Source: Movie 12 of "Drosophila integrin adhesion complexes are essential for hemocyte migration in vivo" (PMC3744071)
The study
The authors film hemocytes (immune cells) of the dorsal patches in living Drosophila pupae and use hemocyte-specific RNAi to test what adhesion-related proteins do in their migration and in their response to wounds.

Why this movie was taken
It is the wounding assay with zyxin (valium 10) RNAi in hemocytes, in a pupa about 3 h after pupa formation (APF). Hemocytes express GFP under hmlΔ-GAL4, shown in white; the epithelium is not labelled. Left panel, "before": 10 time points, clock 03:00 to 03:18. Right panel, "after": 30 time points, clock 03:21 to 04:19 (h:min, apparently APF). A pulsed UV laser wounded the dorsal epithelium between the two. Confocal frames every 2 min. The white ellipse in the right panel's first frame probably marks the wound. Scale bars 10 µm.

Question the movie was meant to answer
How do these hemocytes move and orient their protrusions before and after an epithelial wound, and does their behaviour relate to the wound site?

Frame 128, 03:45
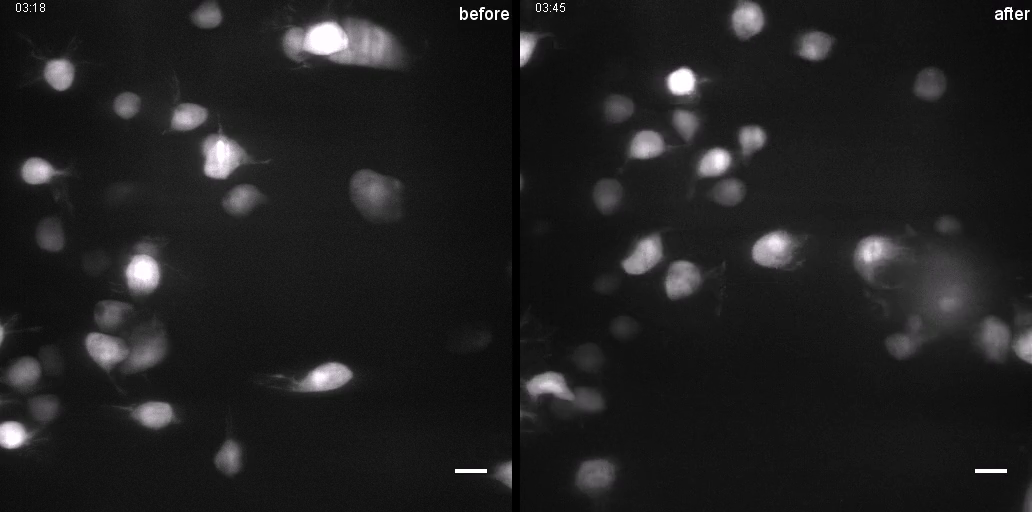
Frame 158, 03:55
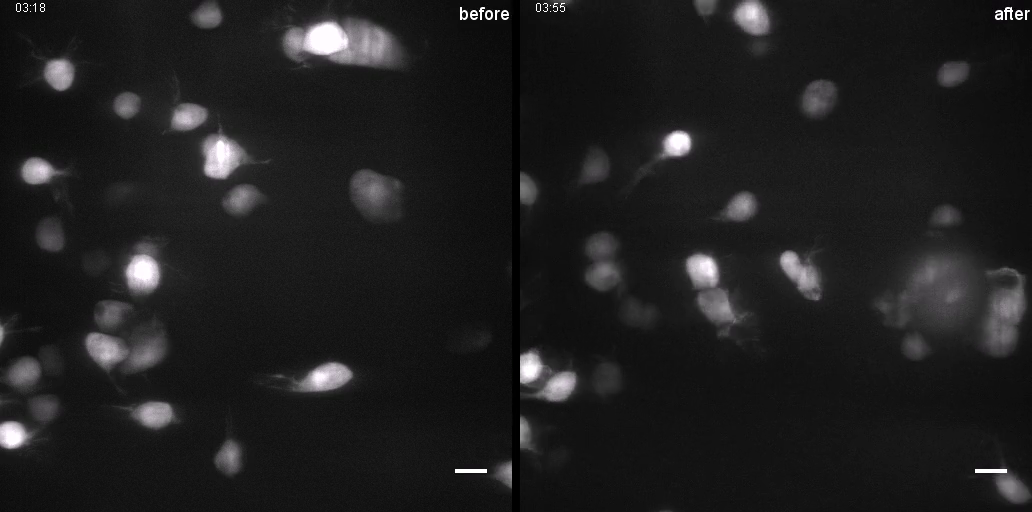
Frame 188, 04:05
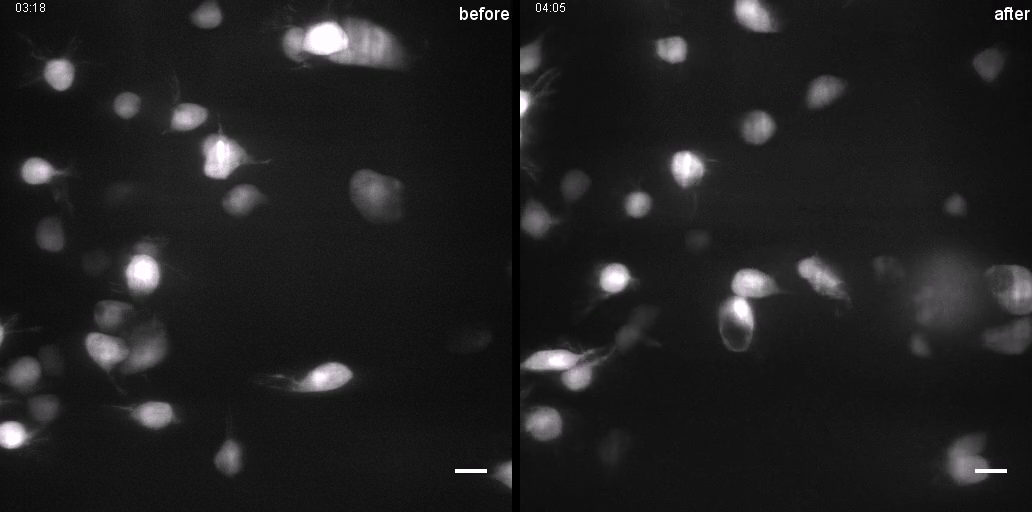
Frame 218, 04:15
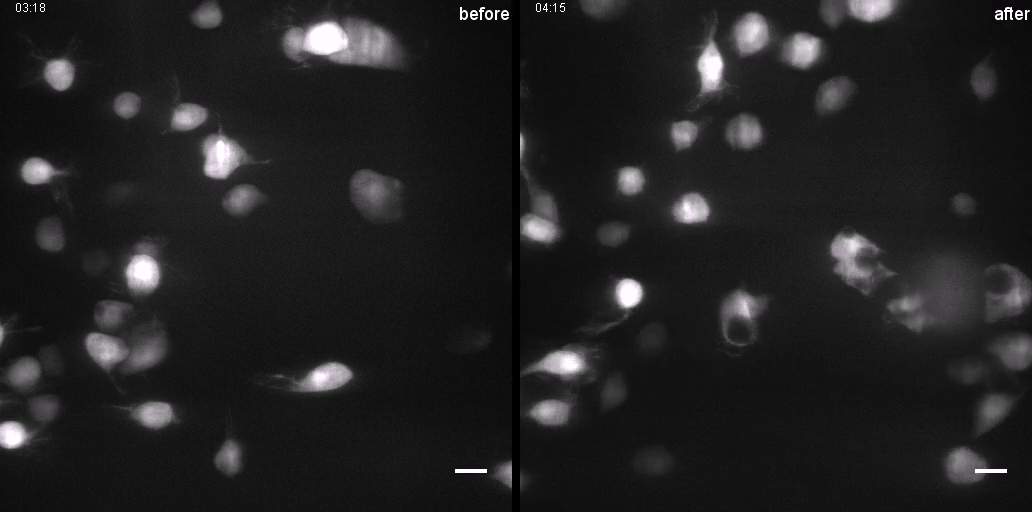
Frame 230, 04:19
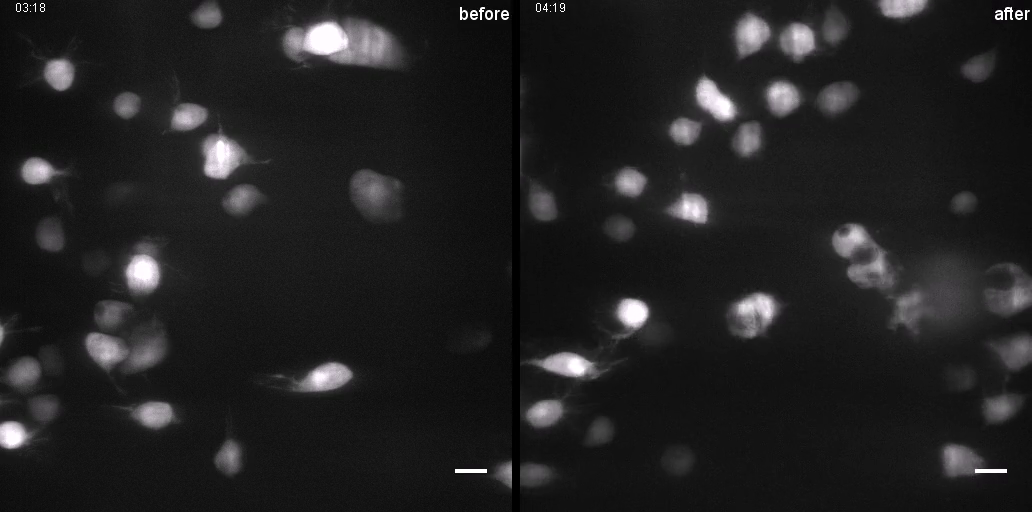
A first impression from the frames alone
Hemocyte stops crawling while it carries one large GFP-poor compartment, then moves again as the compartment shrinks. Seen: several dark spaces appear in the frayed front at about 03:57 and become one large compartment by about 04:03. From then to about 04:15 the body stays within 1 to 2 µm of one place, while its former partner crawls on to the wound. Between 04:15 and 04:19 the compartment breaks into small dark areas and the body shifts by roughly 5 µm. Established: in Dictyostelium and dendritic cells, large-scale macropinocytosis competes with migration for actin and myosin. Inference: this hemocyte may switch between a drinking or engulfing state and a crawling state, which would help explain why recruitment is staggered. One cell, and the restart is only the last few minutes.

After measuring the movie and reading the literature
Hemocyte with a large hollow stalls near wound
One fly immune cell near a wound formed a hollow about 9 µm wide and hardly moved for about 12 minutes, but the only other such cell that could be followed away from a wound both paused and crawled with a smaller hollow, so nothing here shows that the hollow stops the cell.

The tests that would settle this could not be run. Hollow size against speed needs many cells, and only two hollow-bearing hemocytes could be followed away from a wound rim. There is no fluid, corpse or membrane marker and no z information. Cause and content are untested.

What is seen is real, in one cell. At 03:55 a dim hemocyte slides out from behind its partner with a torn-looking front. By 03:57 the front holds several dark spaces, and by about 04:03 one rimmed hollow about 9 µm across. From 04:03 to 04:15 the cell averages 0.60 µm/min, against 1.17 just before and 0.94 after. Its 12-min window of 2.9 µm is the tightest of 212 in the panel, which favours the first reader. At 04:17-04:19 the hollow breaks up and the body shifts by 4-5 µm, over only two intervals. The partner crawls on to the wound.

The causal reading is not supported. The dark area is full size before the firm stop and still large when the shift begins; area and speed do not correlate (rho 0.15, n = 12). One control cell in an unwounded pupa (Movie 7) averages about 2.2 µm/min, near the paper's control mean of 2.77, and makes 3 of 13 steps at 4.5-5.0 µm/min with a dark area at both ends. Against this, its slow spell falls where its hollow looks clearest, its hollow is much smaller, and track overlays disturb the measure. A size threshold stays possible. One inspected paused cell in the main movie has no hollow.

Hollows also occur in at least two cells at this wound and in one at the control wound, so zyxin RNAi is not required. Their size resembles the roughly 10 µm phagocytic cups of embryonic macrophages (PMC7262594). Engulfment is thus the likeliest identity by inference; fluid uptake or an unclosed fold remain open, and the rim is incomplete in intensity in most frames.

The parts of the source paper read, all three figures and its supplement do not mention the compartments. The nearest paper has asked the question: in embryonic fly macrophages vacuolation does not correlate with speed in repo mutants, and only slightly in controls (PMC7428013). Macrophages that stay still while engulfing are described, and the uptake-migration antagonism is worked out in dendritic cells (PMC4491822).

What is left as new is one timed example in a pupal hemocyte. The pause may be coincidence. Hollow diameter against speed in many pupal cells, with a corpse marker, would decide.

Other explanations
(1) A real engulf-or-crawl switch, perhaps only for very large hollows, about 15%. For: coincidence in time in 1 of 1 such cell, the tightest pause of 212 windows, and the control cell's slow spell with its clearest hollow. Against: the hollow forms before the firm stop, area does not track speed, and the restart is two intervals. (2) A dark gap between folds, a thin lamella, or wrapping of an unlabelled neighbour without closure, about 20%. For: no z, the paper tracked speed on maximum projections, the interior is 10-20 grey levels above background, and the rim is incomplete in intensity (hole-filling found a closed hole of more than 5 µm² in only 2 of 13 frames). Against: a nearly complete outline by eye for about 12 min. (3) Drift, focus or display artefact, about 5%. Against: the partner leaves while this cell stays and neighbours remain sharp. Within the best explanation, the pause itself may come from lost partner contact, substrate or a fading cue; none was tested. In the wounded control 14% of windows are 3.0 µm or less, but that is one animal of another genotype with slower tracks, and those cells were not scored for hollows.

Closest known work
Nearest: PMC7428013 (opened). In Drosophila embryos, macrophages facing excess apoptotic cells are slower and more vacuolated, but vacuolation does not correlate with speed in repo mutants and only slightly in controls. Same question and readout; differs in stage, in counting vacuoles and in being population-level. PMC7262594 (opened): phagocytic cups of about 10 µm, nearly as large as the cell body; wild-type macrophages occasionally stay stationary while engulfing by filopods. PMC4491822 (opened): macropinocytosis and migration are antagonistic through myosin IIA in dendritic cells. PMC3863427 (opened): pupal hemocytes vacuolated at 24 h APF. PMC6516643 and PMC4819607: search results only, not opened. Left as new: one timed example in a pupal hemocyte at about 4 h APF of a cell-sized hollow during a pause, without proof of uptake.

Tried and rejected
Greyscale hole-filling mostly failed because the rim is incomplete; replaced by dark area in an eroded mask, which overstates the hollow. First automatic tracks were contaminated by the scale bar, the label and a fixed spot in the wound; excluded and rerun. The tracker drops fast steps (median 1.2 µm/min), so its speeds are compared only within a movie. In my first version I counted two stalled hollow-free cells; the second (bright left cell) is not among the tracked slow windows and is saturated, so it is withdrawn, leaving one. I also presented the 0.5% as a background rate; it is the target's own window. Hollow-bearing cells at the wound rim cannot test arrest, since cells stop there anyway. The target overlaps its partner before 03:55, so its earlier speed rests on one or two intervals. Movies 1 and 3 were viewed only coarsely.

